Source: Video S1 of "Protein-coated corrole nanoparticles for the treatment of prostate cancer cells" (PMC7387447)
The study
The authors coat a fluorescent, light-absorbing gallium corrole, (2)Ga, with human serum albumin (HSA) to make nanoparticles, add them to cultured human DU-145 prostate cancer cells, and test how the cells respond in the dark and after illumination.

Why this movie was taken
It is the light-exposed version of a calcium assay also run without deliberate photoexcitation. Live DU-145 cells were loaded with the calcium indicator Fluo-8 AM for 30 min and washed; 2 µM (2)Ga/HSA nanoparticles were then added, with photoexcitation of the corrole 30 s after addition. Single greyscale panel of widefield fluorescence, ×20 objective, IN Cell Analyzer 2000; brighter means more Fluo-8 signal, which reports intracellular calcium. 21 frames; a clock at upper left starts at 00:00 but is hard to read in the last frame. The interval and total duration are not confirmed. No scale bar. The video number is inferred from file order, caption and text.

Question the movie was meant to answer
Does intracellular calcium signal or cell appearance change after nanoparticle addition and illumination, and if so, when and in which cells?

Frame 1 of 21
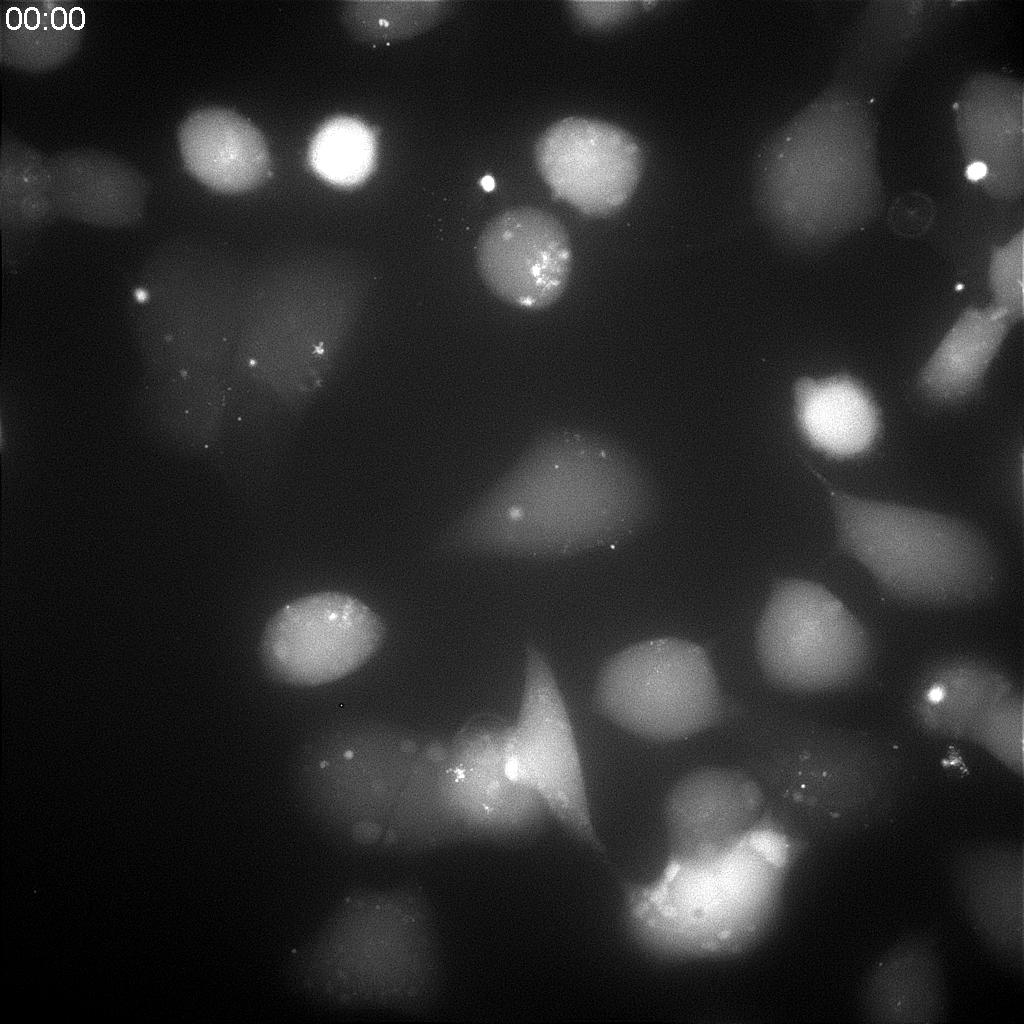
These are DU-145 prostate cancer cells, which at rest keep cytosolic calcium near 100 nM, about ten-thousand-fold below the medium, by pumping it out across the plasma membrane and into the endoplasmic reticulum, while mitochondria buffer surges. That steep gradient makes calcium a quick readout of damage: a leaky membrane, opened channels or emptied stores would all raise it. Inside the cells, esterases trap Fluo-8, which brightens on binding calcium. The experiment asks whether (2)Ga/HSA, once excited, upsets this balance, probably by generating reactive oxygen species that attack membranes and calcium transporters.

At the clock's zero the population is mixed. Spread and spindle-shaped cells, some with thin tapering processes, hold a dim, even signal, consistent with intact cells at low calcium. Several compact, rounded cells are much brighter, as is one in the lower cluster; they may have raised calcium, or simply be thicker or carry more dye, which a single-wavelength indicator cannot separate. Bright puncta in some cells are probably dye sequestered in endosomes or lysosomes; the saturated bead beside the upper-central pair lies free of both cells and is probably debris.

The cells are probably not particle-free. The study's companion movie of 2 µM (2)Ga/HSA without deliberate excitation shows this same field and ends almost exactly here; several of the rounded cells had already brightened slowly over its ten minutes. The stated addition 30 s before light does not fit this neatly.

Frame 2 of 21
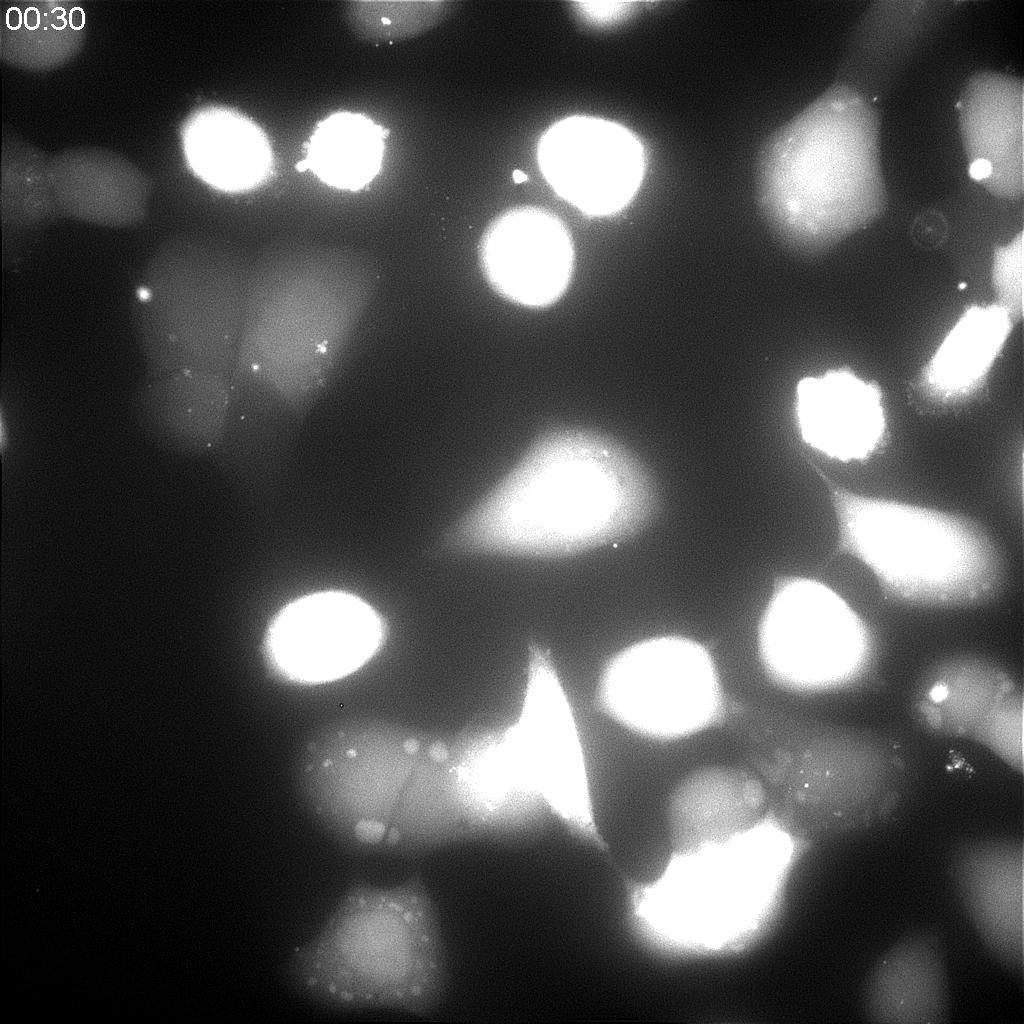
Most of the cells have flooded with free calcium within one interval. Fluo-8 rises to saturation in rounded cells and in spread and spindle cells that were dim at baseline, so their true peaks are hidden; across the cells the median signal doubles in 30 s, whereas in the companion movie of the same cells without deliberate excitation it rose only about a fifth in nearly ten minutes. A rise this fast and cell-wide suggests channel opening, store release or a leaking membrane, outpacing the pumps; the frames cannot separate these. Two already bright, rounded cells now have knobbly margins, probably early blebs, as calcium-driven actomyosin contraction strains the cortex.

The response is uneven. The polygonal upper-right cell more than doubles without saturating, the left-hand group rises less, and cells at the upper-left edge gain least, which argues against a simple global exposure shift. Responders probably differ in particle load, membrane damage or calcium handling, though dye load also matters.

The clock's 00:30 step fits photoexcitation of the corrole. Particle contact and Fluo-8 imaging light alone gave only the slow rise, so neither readily explains this jump, but the light pulse itself is not marked.

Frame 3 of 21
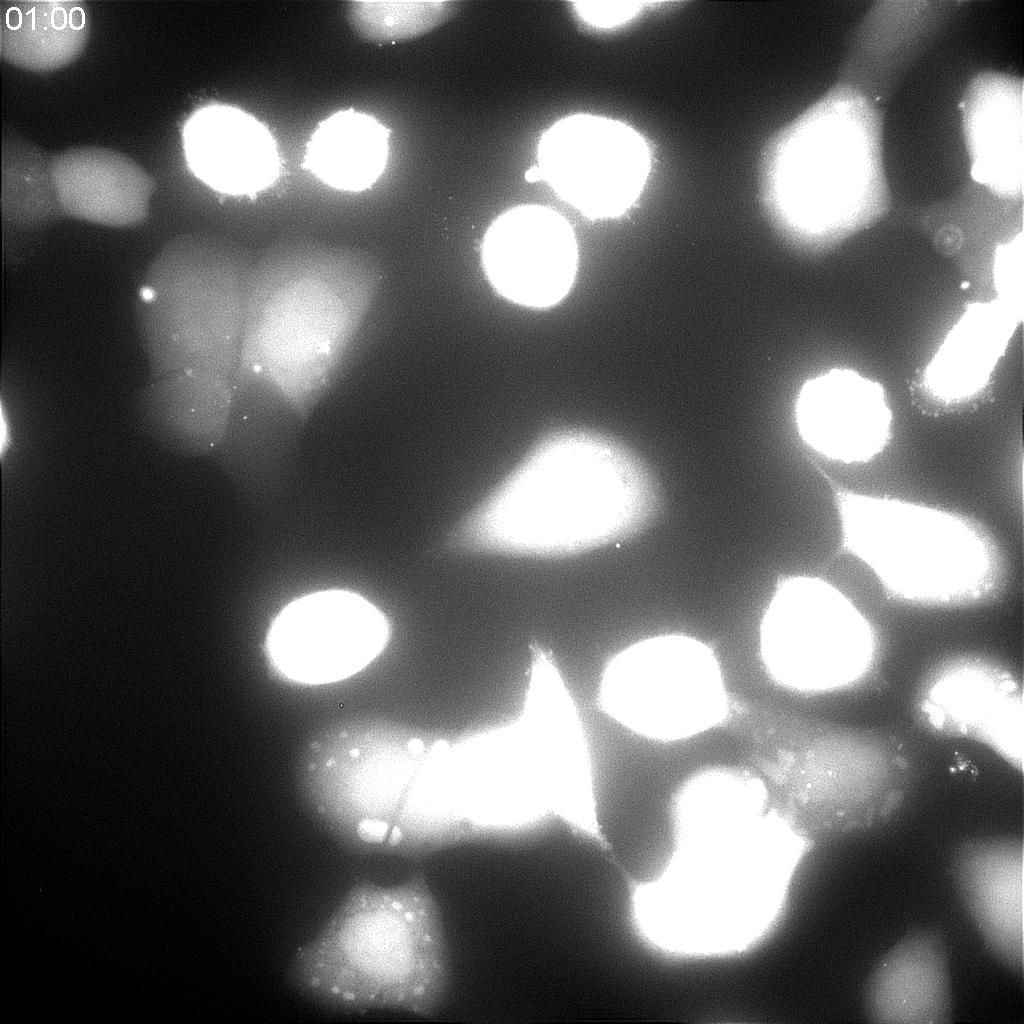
The calcium overload is now recruiting cells that were slow to respond. Between 00:30 and 01:00 the dim cell abutting the bright lower-right cell, the pair at the lower right edge and the upper-right edge cell jump to or near saturation, and the polygonal cell completes its rise. Some cells I called weakly responsive were therefore only delayed, so cells differ partly in latency, probably in how soon damage or influx outruns their pumps. Contact alone does not explain the order: the flat, granular cell beside saturated neighbours brightens to about three times its baseline but stays well short of them.

No early responder visibly recovers, which favours continuing influx or failed clearance over a brief store-release transient, although saturation could hide a partial fall. Round bodies on the newly responding cells brighten with them, so they are probably blebs continuous with the cytosol. The upper-left rounded cell gains a finely spiky margin, suggesting cortical disturbance is spreading. The left-hand group joins the surge too: its right-hand cell brightens to nearly three times baseline, with the signal concentrated over the nucleus, and its upper neighbour also climbs. These gains far exceed the added background haze, so the group is responding; only its two lower cells stay faint.

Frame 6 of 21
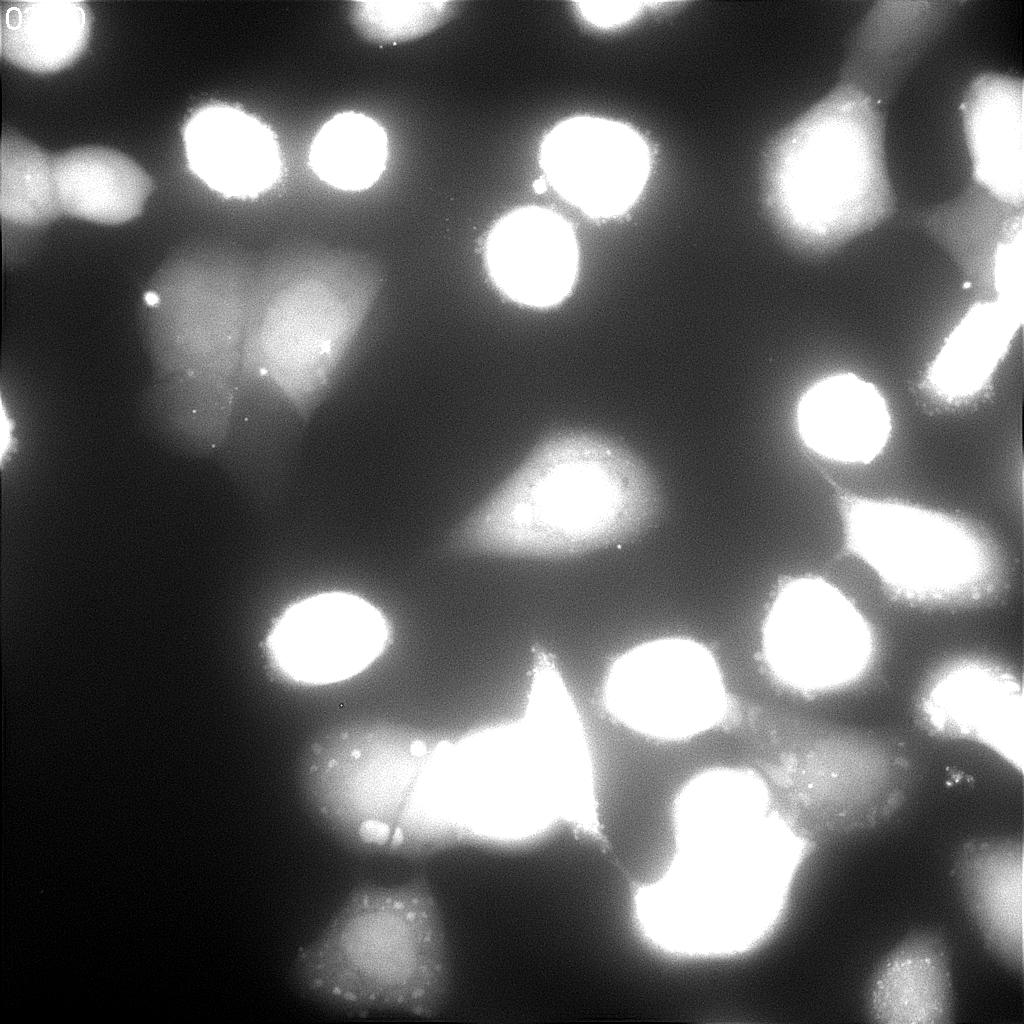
Calcium has passed a first peak in many of the cells that still have room to report a change. From about 01:30 Fluo-8 falls in the central spindle cell, whose bright nuclear region now stands out from dimmer cytoplasm, in the polygonal cell's periphery, in the granular lower-left cell and, more weakly, across the left-hand group. The late cells keep rising at first: the pair at the upper-left edge climbs, and the corner cell nears saturation. The haze around saturated cells also dips by several per cent, so they may be easing as well. Pumps may be clearing calcium, or the dye may be leaking or bleaching, so falling signal does not prove recovery; unequal timing between cells argues against a simple lamp change. The nuclear contrast may reflect thickness or dye retention. This weakens my earlier case for uniformly sustained influx.

The cell surface is also remodelling. The scalloped cell and one upper-left rounded cell become smooth while their outlines shrink slightly, which suggests bleb retraction rather than swelling. Fine beads around other cells are probably small blebs or shed vesicles. The bright bead touching the upper-central pair is the free particle present from the start, not a bleb.

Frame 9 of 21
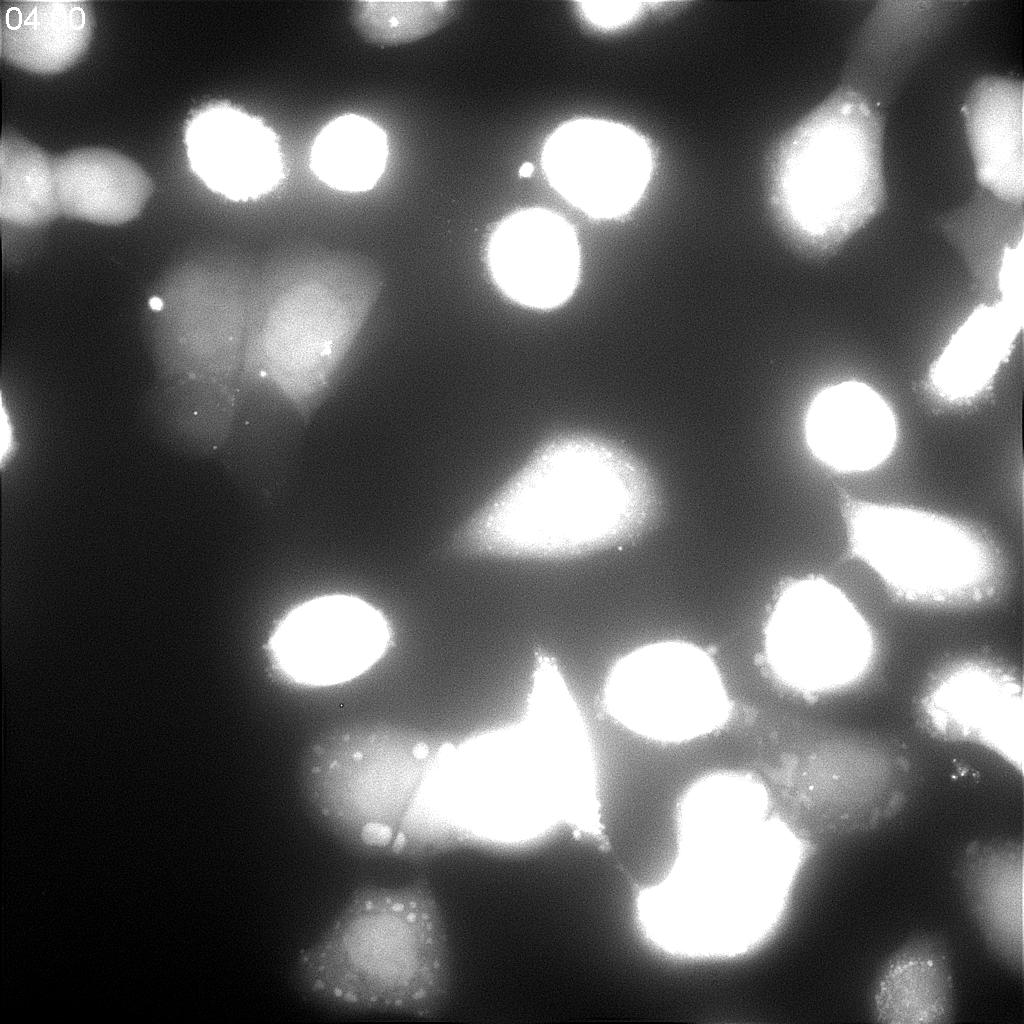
Calcium control is failing again in the first cells to dip: from 02:30 to 04:00 the central spindle cell's Fluo-8 signal climbs steadily, and the dimmed cytoplasm returns almost to saturation around the nucleus. The granular lower-left cell keeps falling until about 03:00–03:30 and then turns upward. Their earlier falls were therefore temporary dips rather than lasting recovery, and the rebound argues against dye leakage or bleaching as the main cause. Probably pumps briefly gained ground before renewed influx or store release overtook them. Later responders are still on the way down: the upper-edge cell fades from near saturation to grey, and the corner, upper-right edge and lower-right edge cells dim too, so the same dip seems to run through cells at different times rather than marking a resistant minority.

The cortex keeps remodelling. Rounded cells at lower right carry more distinct blebs, consistent with the cortex detaching from the membrane under contraction. The polygonal cell and its dim neighbour draw back from each other, suggesting contraction or weakening adhesion. In the left-hand group the upper cell slips further while its right-hand neighbour bottoms out and begins to rise, so cells still differ in timing.

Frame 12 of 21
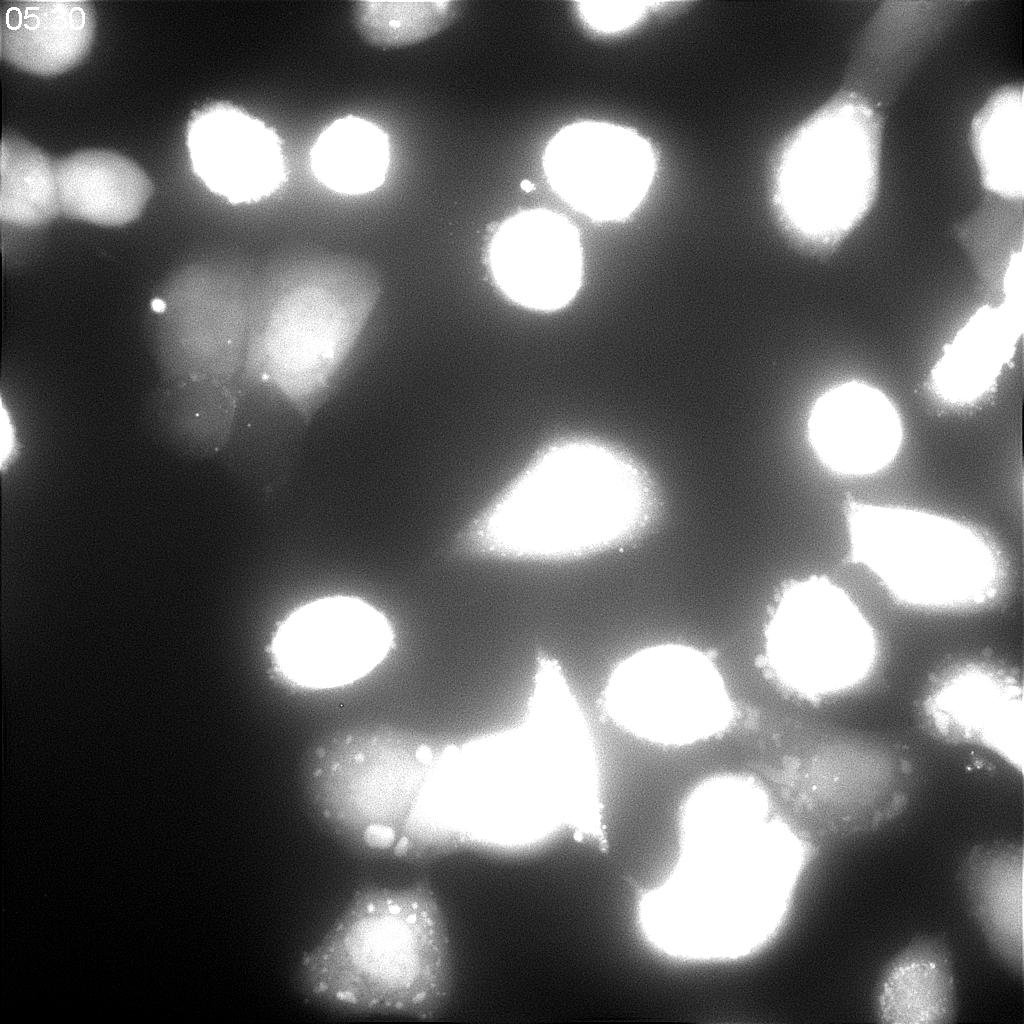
Calcium control keeps failing, now mostly as a slow climb rather than a sudden jump. The polygonal cell, whose periphery had faded earlier, brightens steadily from 04:00 to 05:30 until nearly all of its body saturates, and the granular cell at lower left climbs past its first peak, most strongly over its nucleus, where the cell is probably thickest. The upper-edge, corner and lower-right edge cells stop falling near 04:30 and turn upward, and the upper-right edge cell returns to saturation. So many cells have now dipped and then rebounded, which makes bleaching or dye loss an unlikely main cause of the dip. Gradual rises suggest influx slightly outpacing tiring pumps, perhaps as ATP falls, though progressive oxidative damage or continued light exposure could do the same.

Adhesions are weakening too: the tapered cell at right shortens the thin process at its tip, and the upper-right edge cell pulls inward, consistent with contraction. Small blebs multiply on the lower cell of the upper-central pair. Bright cells still retain dye, which argues against gross membrane rupture. The left-hand group is split: its right-hand cell is back near its early peak, while the others stay dimmer.

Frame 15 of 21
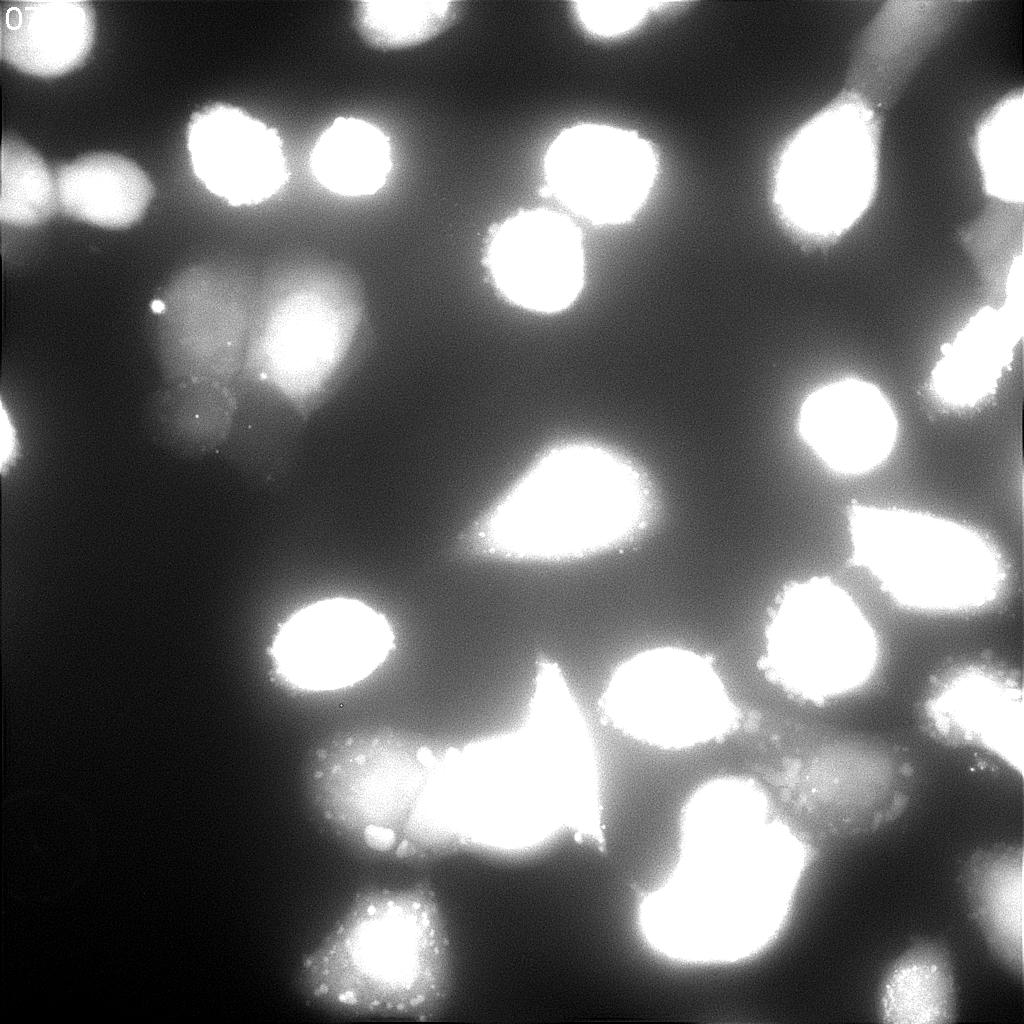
A second rise in calcium is now carrying cells past their first peak. In the left-hand group the right-hand cell, which surged early, dipped and recovered, climbs from about 06:00 to 07:00 until its centre nears saturation, and its outer corner draws in as it rounds. Its upper neighbour also brightens, while the two lower cells stay faint. All touch, yet they differ in size of response rather than simply in whether they respond, which favours each cell having its own load or pump capacity over overload spreading through contacts.

The upper-edge cell that had faded to grey saturates again, another dip and rebound, so its fade was not mainly dye loss. The pair at the upper-left edge and the granular cell's perinuclear region also climb, by more than the added haze would explain.

The cortex still yields: the smooth round cell at right bulges at its top by 06:00, then becomes broader and angular, probably a wide bleb being absorbed into its outline. Small blebs stud the central spindle cell.

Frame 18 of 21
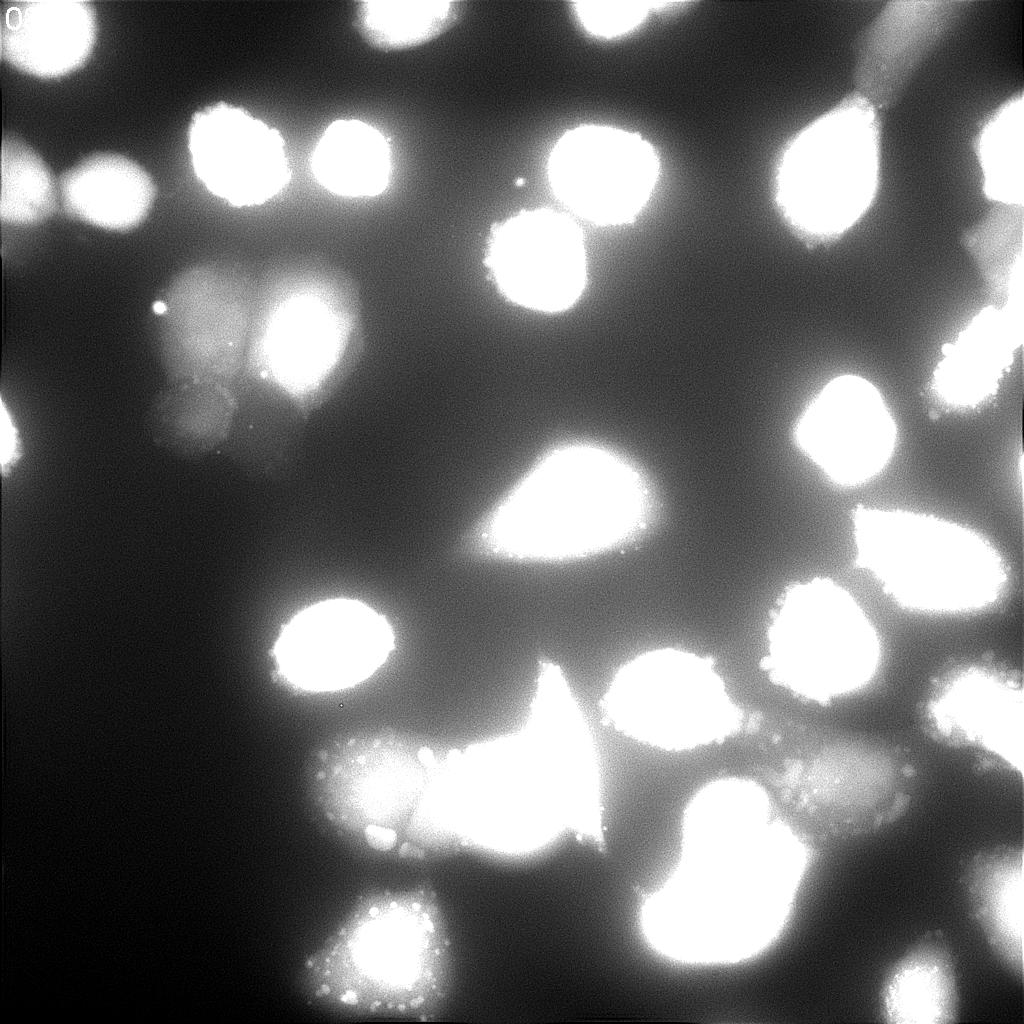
Cell shape is now changing more than calcium, because most cells are already saturated and any further rise in them is hidden. The smooth round cell at right keeps deforming from 07:00 to 08:30, bulging at its top, side and base until it is almost diamond-shaped, and its bright outline grows by about a tenth. Broad bulges like these suggest pressure pushing the membrane out where a contracting cortex has weakened, though swelling or flattening could contribute. The spiky cell near the right edge enlarges a small bleb at its tip.

Slow calcium loading continues in cells with room left to report it: the upper-left edge pair, the lower-right corner cell and the granular cell all brighten. In the left-hand group, the right-hand cell's saturated core spreads and becomes more sharply rounded; its upper neighbour keeps brightening slowly, while the two lower cells stay faint. Neighbours in contact therefore still load at very different rates.

